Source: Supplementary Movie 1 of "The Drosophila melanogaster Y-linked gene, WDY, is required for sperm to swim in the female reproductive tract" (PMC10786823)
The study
The authors use CRISPR to make mutants of the Y-linked gene WDY, and compare sperm from mutant and control males in the male and female reproductive tracts.

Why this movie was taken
It is the control recording for sperm taken directly from males; a matching movie shows WDY mutant sperm. Seminal vesicles of control males, 2–5 days after eclosion, were torn open in a 15 µl drop of PBS on a glass slide, releasing a mass of sperm. Single panel, brightfield, 50× objective, no fluorescent marker or colour shown. According to the methods, clips were taken around the edge of the sperm mass at 60 frames per second for about 8 s; this file has 200 frames, and whether its playback rate matches the original recording is not stated. No clock, scale bar or labels are visible in the frames. The exact control line is not given for this movie.

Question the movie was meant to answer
What movement, if any, do the tails of control sperm show after release from the seminal vesicle, and how does it vary between sperm?

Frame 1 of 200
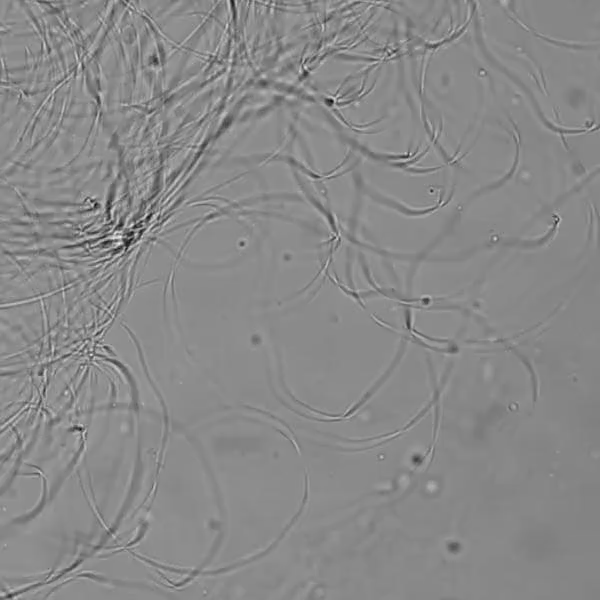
These are mature Drosophila sperm, cells known to be nearly 2 mm long and almost all tail, so the field probably holds only part of most of them. In each tail, dynein motors slide the microtubule doublets of an axoneme, and restraint of that sliding turns it into bends that travel along the cell. Two long mitochondrial derivatives run beside the axoneme. Males store finished sperm, packed and coiled, in the seminal vesicle until ejaculation; in females, tail movement is needed to enter and use the storage organs. WDY is Y-linked and so expressed only in males, and this control sets the baseline of tail beating against which mutant sperm will be judged.

The torn vesicle has released its sperm into PBS, but they have not dispersed. Tails remain crowded and aligned in bundles that converge on dense nodes, probably from their packing in storage and mutual entanglement. At the edge of the mass, single tails and small groups loop into open buffer, many in smooth arcs and some with tighter bends, where they have room to move. Curvature alone cannot show beating: an arc could be a wave in progress or a passive coil left from storage. Later frames must show whether bends travel, and in which tails.

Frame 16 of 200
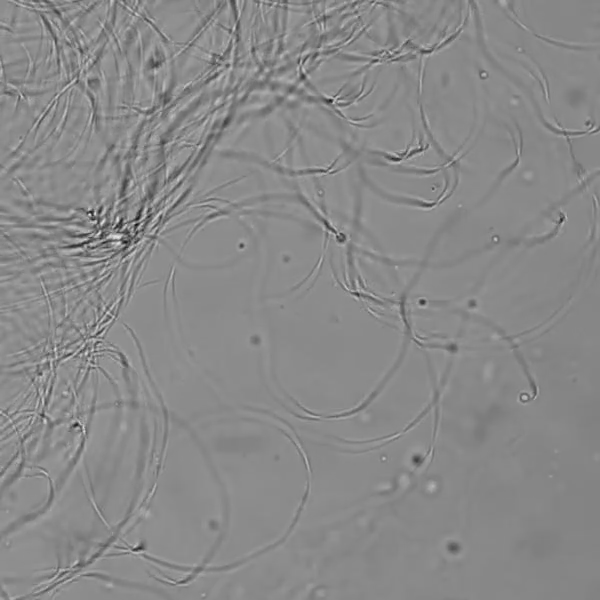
Many of these control tails are already beating, at two clearly different tempos. The hooked tail at the outer edge of the mass curls tight, opens and curls again about every seven frames, and a looped group beside the main bundle pulls into a sharp kink and relaxes at nearly the same pace. A tail reaching farther into open buffer bends about twice as fast, once every three to four frames. Its kink forms at the free end and lies nearer the mass one frame later, as if the bend travels inward. This repeated shape change, while most suspended particles barely move, argues for dynein-driven bending rather than flow or elastic unwinding. With the playback rate uncertain, I would not turn it into a beat frequency.

Activity is uneven in size too. The large arcs in open buffer hold nearly the same course, but a short break in one opens and closes every three to four frames, so it is probably beating with small amplitude or through depth. One neighbouring pair scarcely changes. Neither female fluids nor accessory-gland secretions were evidently required to start this beating.

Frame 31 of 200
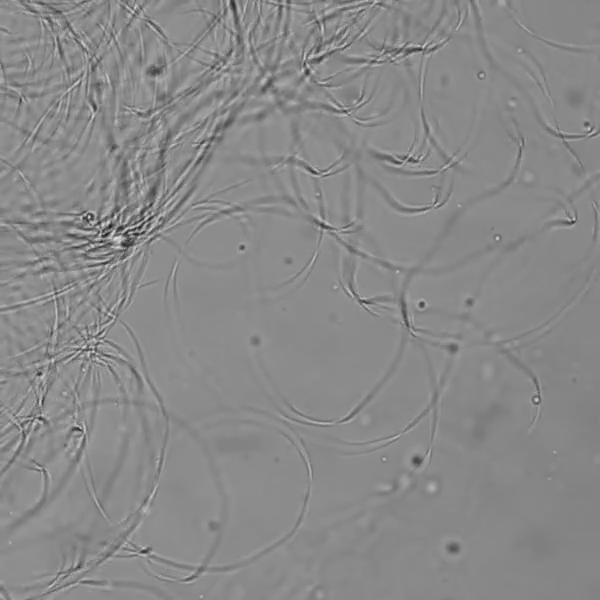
These control sperm keep beating, and the bending is now clearly cyclic. In the small group alongside the main bundle, the tails form a rounded trough, pull it into a sharp kink with upturned ends, relax and repeat, regaining similar shapes after six to seven frames. The outer hooked tail curls on nearly the same schedule. Such recurrence fits dynein activity switching between sides of the axoneme; passive recoil would settle instead. Neighbouring tails often bend together, probably because contact and crowding couple them, though each cell's contribution is unresolved.

The tail reaching into open buffer holds its faster tempo, bending and straightening about every three frames. It sweeps past a small ring that is a separate loose particle, which drifts up to the tail and briefly overlies it. Two sperm segments in the same drop can therefore run at rates about twofold apart, so the difference comes from the cells or their mechanical load rather than from the buffer.

The broad arcs change little in outline, the quiet neighbouring pair barely changes, and the dense node stays put.

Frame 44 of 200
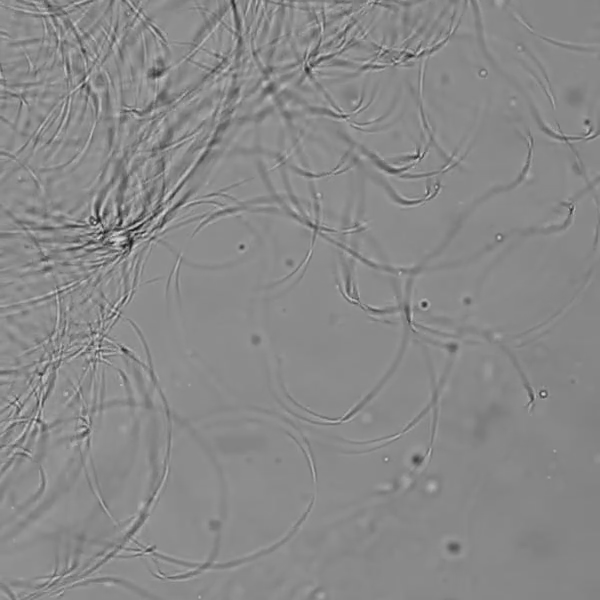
These control sperm keep up a steady beat. The hooked tail at the outer edge of the mass folds back, opens with its tip raised and folds again about every eight frames. Along its shaft each sideways swing reaches the outer stretch first and the stretch nearer the mass a few frames later, so its bends travel from the free end inward. Sperm flagella usually send bends from the head end toward the tail tip. Either this free end is the head end, or the wave runs in reverse; without a head marker I cannot tell.

The tail in open buffer still beats about every three to four frames, so separate axonemes evidently keep their own rhythm. The loose ring has now drifted clear of it.

The crowded mass is active too. Tails fanning from the dense node repeatedly shift and re-arch while the node holds its place, and a small particle beside it is jostled toward them. Force is evidently being generated there, but overlapping tails hide which cells produce it. The broad arcs mostly hold their courses, with slight reshaping of some inner strands.

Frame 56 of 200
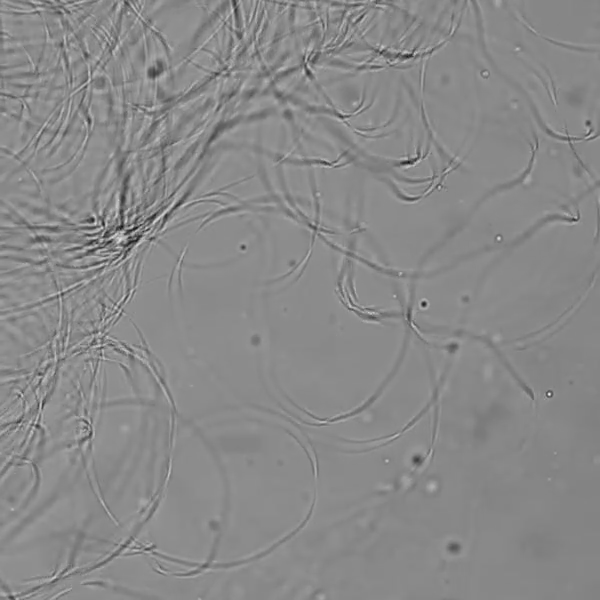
Control sperm inside the bundle are now visibly reshaping, so the activity is not confined to free edges. Tails running from the dense node had followed a fairly straight, steep course. Over a few frames a strong bend appears partway along them and remains to the end of this stretch, turning a group of strands over into an arch. Dynein in many adjacent axonemes probably bends this stretch together, although pull from active neighbours could also bow it. This particular bend makes no clear advance, unlike the inward-travelling bends of the hooked tail. Tails above the node draw into a more upright strand while the node itself holds.

The hooked tail folds and reopens about every eight frames, as before, while the tail in open buffer keeps bending near its tip every three to four frames. The two tempos are therefore stable in neighbouring cells. The nearby loose ring shifts farther than most other particles, perhaps pushed by fluid that the fast tail moves.

One broad arc changes slightly, its sharp trough becoming rounder, by bending or by being pulled. The quiet tail pair remains nearly still.

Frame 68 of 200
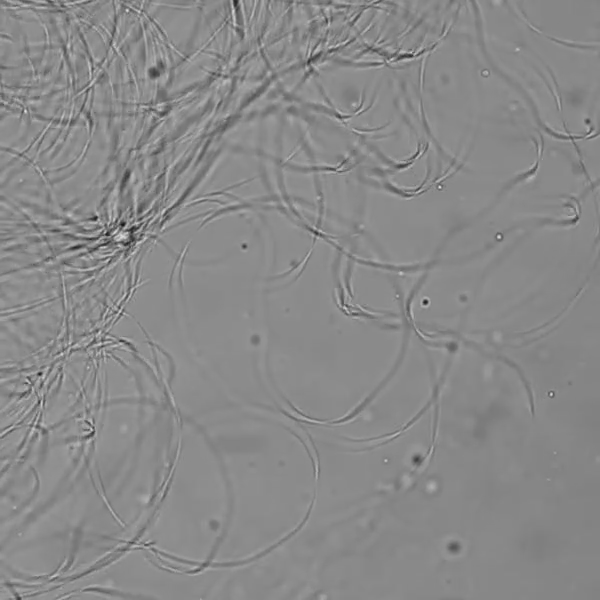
The bend in the bundle beside the dense node proves to be temporary. The tails start arched over, straighten, bend again and by the end run straighter once more. Repeated reversal in one place fits active bending of many tails together better than a lasting deformation. I still cannot tell whether those tails synchronise their dyneins or are tugged by active neighbours.

The control sperm at the edge keep their two tempos. The hooked tail folds tightly, opens and refolds in about eight frames, and bends keep passing along its shaft from the free end toward the mass. The tail in open buffer runs through more than two cycles in the same time: a kink forms at its tip, shifts inward as the end straightens beyond it, rounds out nearer the mass, and a new kink follows at the tip after three to four frames. With so few frames per cycle, following one bend rests on the nearest match between frames.

The broad arcs largely hold their courses, the quiet pair stays still and the node does not advance.

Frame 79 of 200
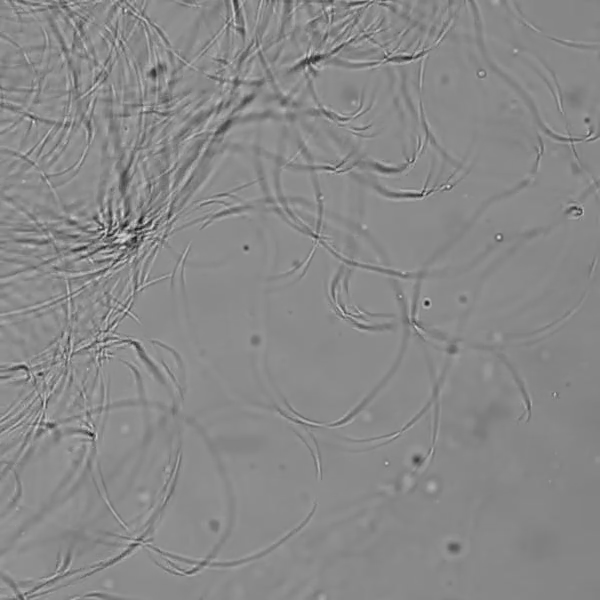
The control sperm keep beating, as expected of self-sustained dynein cycles with enough ATP. The hooked tail opens within a few frames and is curled tight again by the end. The looped group beside the main bundle passes from sharp kink to rounded trough, kinks again and relaxes, about eight or nine frames per cycle. The tail in open buffer kinks at its tip every three to four frames, so bending reaches the last visible part of the flagellum.

Tails above the dense node start fairly straight, then fan out and partly arch over again without shifting the node. That supports repeated bending within the bundle, still without showing whether neighbouring axonemes are synchronised.

The broad arc's break keeps opening and closing, now about every three frames and conspicuously at the end. This fast rhythm resembles that of the tail in open buffer, so the arc is beating too, either as one tail dipping out of focus or as two overlapping ends moving against each other. The quiet pair stays nearly still.

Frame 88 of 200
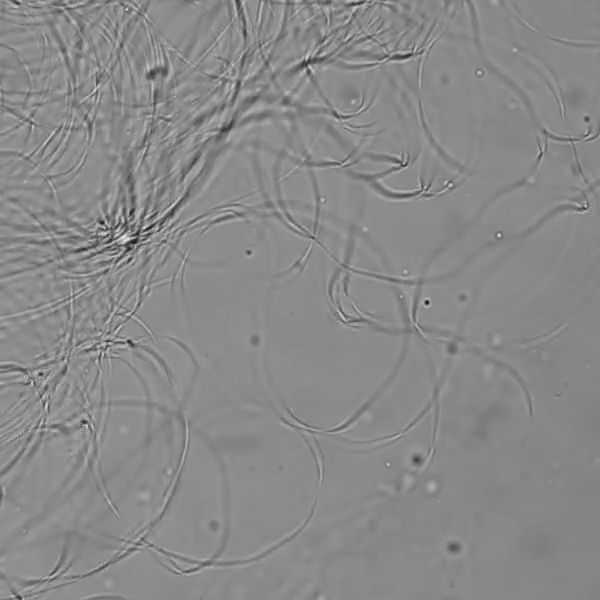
The control sperm are still beating, and part of the movement is probably three-dimensional. The break in the broad arc closes and the loop is continuous through most of this stretch. In another long arc at the outer edge, the far stretch is visible at the start and gone by the end. Brightfield has shallow focus, so a flagellum whose bends leave one plane would fade like this, although two overlapping tail ends remain possible in the first arc.

The hooked tail goes from tight curl to open, curled again and open again in about six frames, quicker than the eight of its preceding cycles, so a single sperm's rhythm varies from beat to beat. A kinked group beside the bundle sharpens, rounds and flattens once over the interval.

Below the dense node, a tail that had barely cleared the bundle edge now stands out as a small loop and widens into open buffer. It may be pushed out by beating elsewhere along its length, or it may be uncoiling. Strands above the node gather from a loose fan into a straighter cord. The node and the quiet pair stay put.

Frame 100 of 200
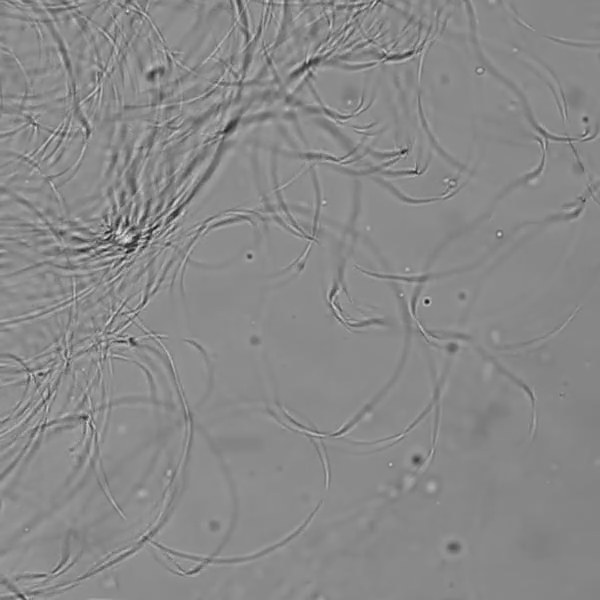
The control sperm are still cycling, with some wobble in their rhythm. The looped group beside the bundle kinks, rounds and kinks again within six to eight frames. The outer hooked tail curls tightly near the start, opens, and folds back only at the end, about ten frames later, so its cycle has lengthened after its brief quick beats. The tail in open buffer meanwhile repeats every three to four frames, each kink forming at the tip and passing inward.

The gap in the broad arc has returned, and a strand crossing toward the open buffer also fades and ends as two separated stretches. These ends may be dipping out of the shallow focus, or overlapping tails may be parting; doubled lines at the arc's earlier join favour overlap there.

The loop below the dense node keeps widening while a suspended particle in its path stays put, so drifting fluid is unlikely to carry it. Deeper in the mass, strands gather into a darker cord, while the dense node holds.

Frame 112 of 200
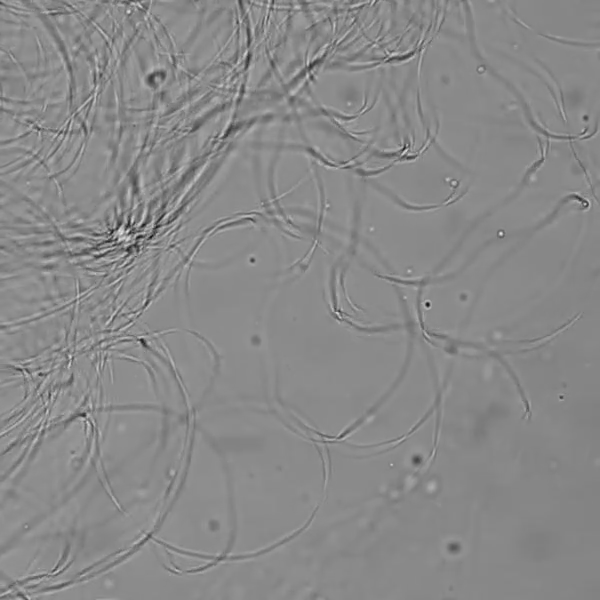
The crowded part of the mass now appears to share the slower rhythm of its free edges. Strands above the dense node draw into a tight, dark cord, loosen and begin to tighten again, about eight or nine frames per cycle. The looped group beside the bundle returns from rounded trough to kink and rounds again over a similar interval, and the outer hooked tail curls, opens and begins another cycle at nearly the same pace. Such matching favours repeated dynein-driven bending in the bundle, with contact and shared fluid probably coupling its tails; a pull from active neighbours would look similar.

Not every sperm follows it. The tail in open buffer, which crosses active neighbours, still completes a beat every three to four frames, so physical proximity does not impose one frequency.

The broad arc's gap closes again, and the separated strand near the open buffer rejoins. These reversible breaks fit tails dipping in and out of focus, or ends sliding past one another. The loop below the node continues to widen, while the node and quiet pair hold their places.

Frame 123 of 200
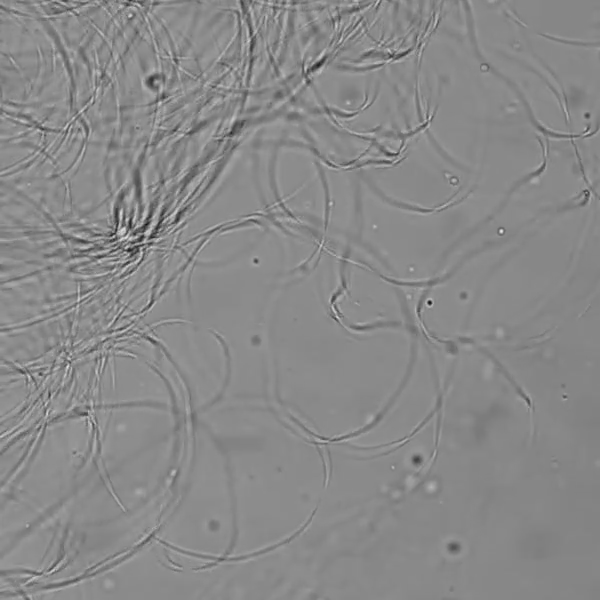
These control sperm keep beating, and their bends probably swing in and out of the focal plane as well as within it. A tail crossing from the bundle toward open buffer shows this best. A stretch near the bundle comes sharply into view, fades while a stretch farther out sharpens, then the tail reappears as one longer line about seven frames after its first appearance. This recurrence near the slower beat rhythm favours three-dimensional axonemal bending over chance overlap. The outward order would fit a bend travelling toward open buffer, opposite to the hooked tail, but I did not follow one bend continuously here.

The outer hooked tail curls, opens and curls again in six to seven frames. Strands above the dense node become upright, cross and become upright again on a similar schedule. The broad arc's gap opens and closes about every three frames, the tempo of the fast tail in open buffer, so that arc is beating as well. A long outer tail has nearly faded, probably through a change in depth.

The node stays anchored and the mass makes no headway.

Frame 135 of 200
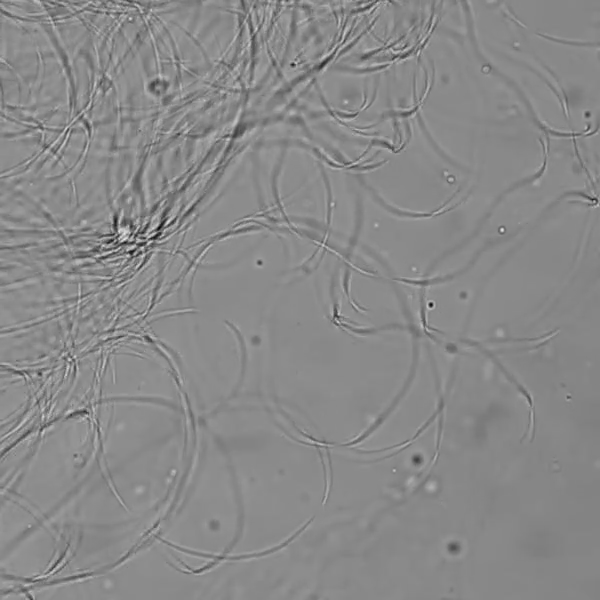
Control sperm in the looped group beside the bundle keep beating, and they do not move as one unit. The group rounds, kinks sharply, rounds and kinks again, with the two kinks seven to eight frames apart, so the dynein cycle holds its earlier pace. At each kink at least one tail swings clear of its neighbours, then rejoins them. Contact and shared fluid probably couple these axonemes only loosely, letting each sperm bend with its own timing or shape.

The loop widening below the dense node is actively beating. Its upper part breaks and rejoins about every three frames, while the stretch leading to the break goes from arched to nearly straight. The regular recurrence argues for a tail, or two meeting tails, swinging through the shallow focus rather than for a passive coil. The loop's far side also shifts outward although a nearby particle stays put, so flow is unlikely to move it.

The dense node holds while its strands loosen.

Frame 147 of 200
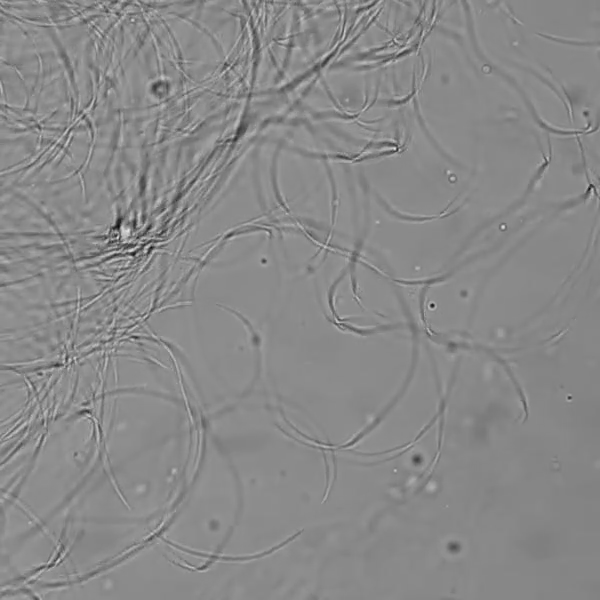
Separate groups of control sperm are beating out of step, as expected if each axoneme runs its own dynein cycle rather than following a shared drive such as flow or vibration. A looped group in open buffer starts sharply kinked, rounds, kinks again seven to eight frames later and is rounded at the end. The group beside the bundle does roughly the reverse, starting as an open trough and ending folded nearly flat. The tail reaching into open buffer re-forms its tip bend every three to four frames, so it completes about two cycles for each of theirs.

The loop below the dense node bows outward until its edge overlies a suspended particle. The particle does not move, so the tail probably passes at another depth, and flow is again unlikely. The break in the loop opens and closes about every three frames. One tail end in the arch beside the node curls under and stays curled, through slower bending or restraint.

Strands above the node regroup while it holds.

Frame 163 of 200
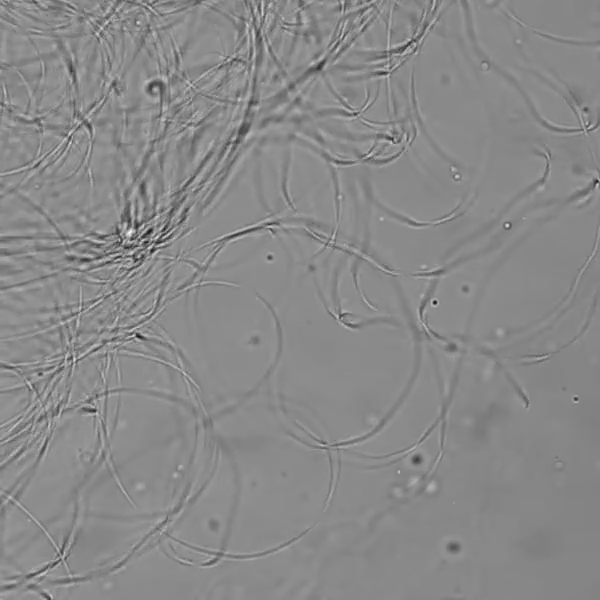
The control sperm keep their rhythms, and two looped groups drift relative to each other. The group in open buffer kinks near the start and again about seven frames later; the group beside the bundle folds flat at intervals of seven to nine frames, and the delay between the two is not the same at successive kinks. A changing delay fits separately running dynein cycles better than one shared drive. The tail in open buffer straightens and kinks at its tip about every four frames, a little slower than before. Each kink lies nearer the mass in the next frame or two, so its bends still travel inward.

Slower displacement is superimposed on this beating. The loop below the dense node bows clear of the particle it overlay, which hardly moves, and its break closes, then reopens. Tails could be sliding past each other, perhaps pushed by beating elsewhere along their length; a bend leaving the focal plane could look similar. The outer hooked tail has also carried its free end out to the limit of view, much farther than the particle beside it has moved. Individual tails therefore shift outward even though the dense node holds.

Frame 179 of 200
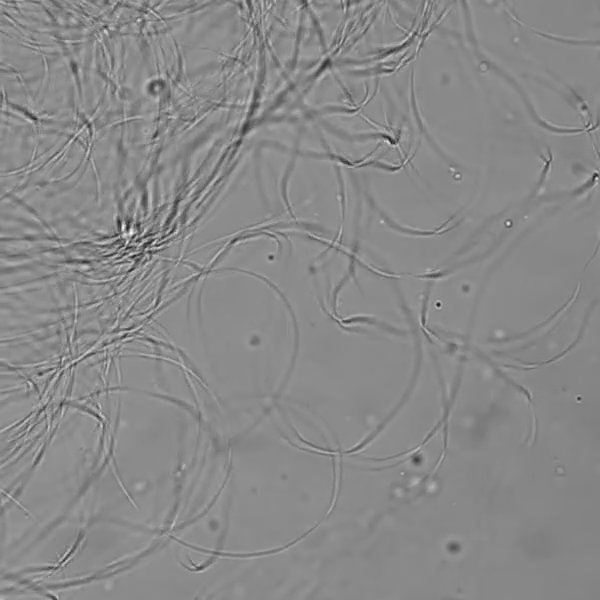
Two motions now run together in these control sperm: a regular beat, and a slower shift of some tails along their own curves. The loop below the dense node keeps widening, bowing further into open buffer while a suspended particle inside it stays put, and it is continuous at the end. In the arch beside the dense node, the tail end that curls under reaches farther along the arch and down, so slow sliding or growing curvature fits better than the simple restraint I suggested earlier. Bending elsewhere along these very long cells probably feeds tail through such curves, although a change in focal depth could also lengthen a visible end.

The fast dynein cycles continue at different rates. The looped group in open buffer is tightly kinked at the start and again about six and twelve frames later, while the tail reaching into open buffer repeats its downward curve about every four frames. A tail hanging between bundle and arch touches the arch and draws back about every seven frames, probably as its end swings through focus. The node itself does not advance.

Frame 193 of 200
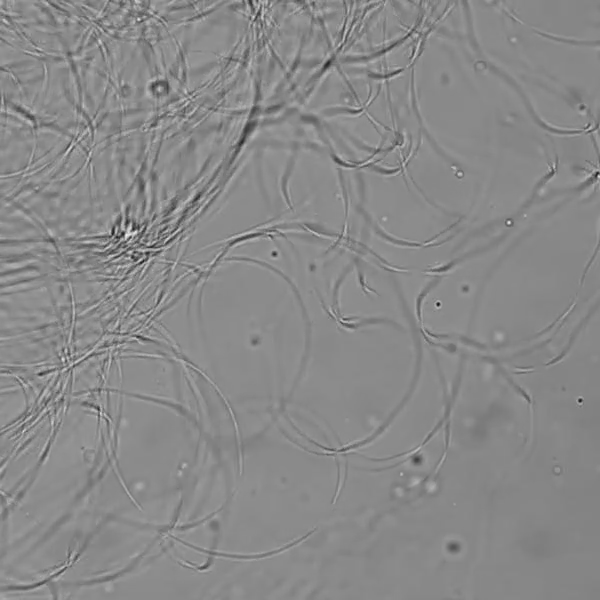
These control sperm beat almost to the end of the clip, with at most slight slowing: the fast tail in open buffer now takes nearly four frames per beat against just over three at the beginning. A small fall in ATP or a change in its load could do this. The looped group in open buffer kinks to a point soon after the start, rounds, and kinks again about seven frames later. The tail hanging between bundle and arch touches the arch at nearly the same moments and shortens in between, a link in timing that suggests its end swings through focus with each beat.

The slow motion continues, but not in one direction everywhere. The loop below the dense node bows outward while the particle inside it stays put, and the broad arc's gap keeps opening and closing every three to four frames. The curled end in the arch, which I described as gradually lengthening, instead shortens to a stub within about five frames and stays short, so a reversible bend or a change in depth now looks likelier than steady sliding. The dense node holds, so vigorous beating still moves tails only locally, probably because entanglement anchors them.

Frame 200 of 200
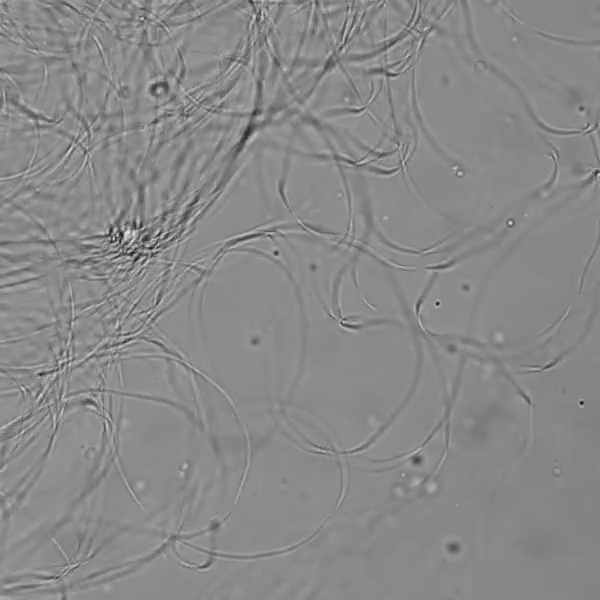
These control sperm are still beating in the last frames, so their axonemes ran through the whole clip on the energy they carried. The tail hanging between bundle and arch is short at the start, runs into the arch within two frames, is short again by the fifth and then rejoins. That is close to its earlier pace of six to seven frames, with ordinary variation.

The broad arc's gap closes and reopens every three to four frames, while a long outer tail opens a similar break; both fit bending through depth or overlapping ends. The loop below the dense node bows farther out and its visible end reaches farther, so slow reshaping, and perhaps sliding, continues there.

Control tails thus bend rhythmically without female fluids, some about twice as fast as others, with loose coordination. Where bends could be followed in free ends, they travelled from the free end toward the mass. A wave running inward should push the cell outward, which fits the earlier outward shift of the hooked tail. The node never advanced with them, probably because of entanglement, so this clip shows working motors and local displacement but cannot test free swimming.

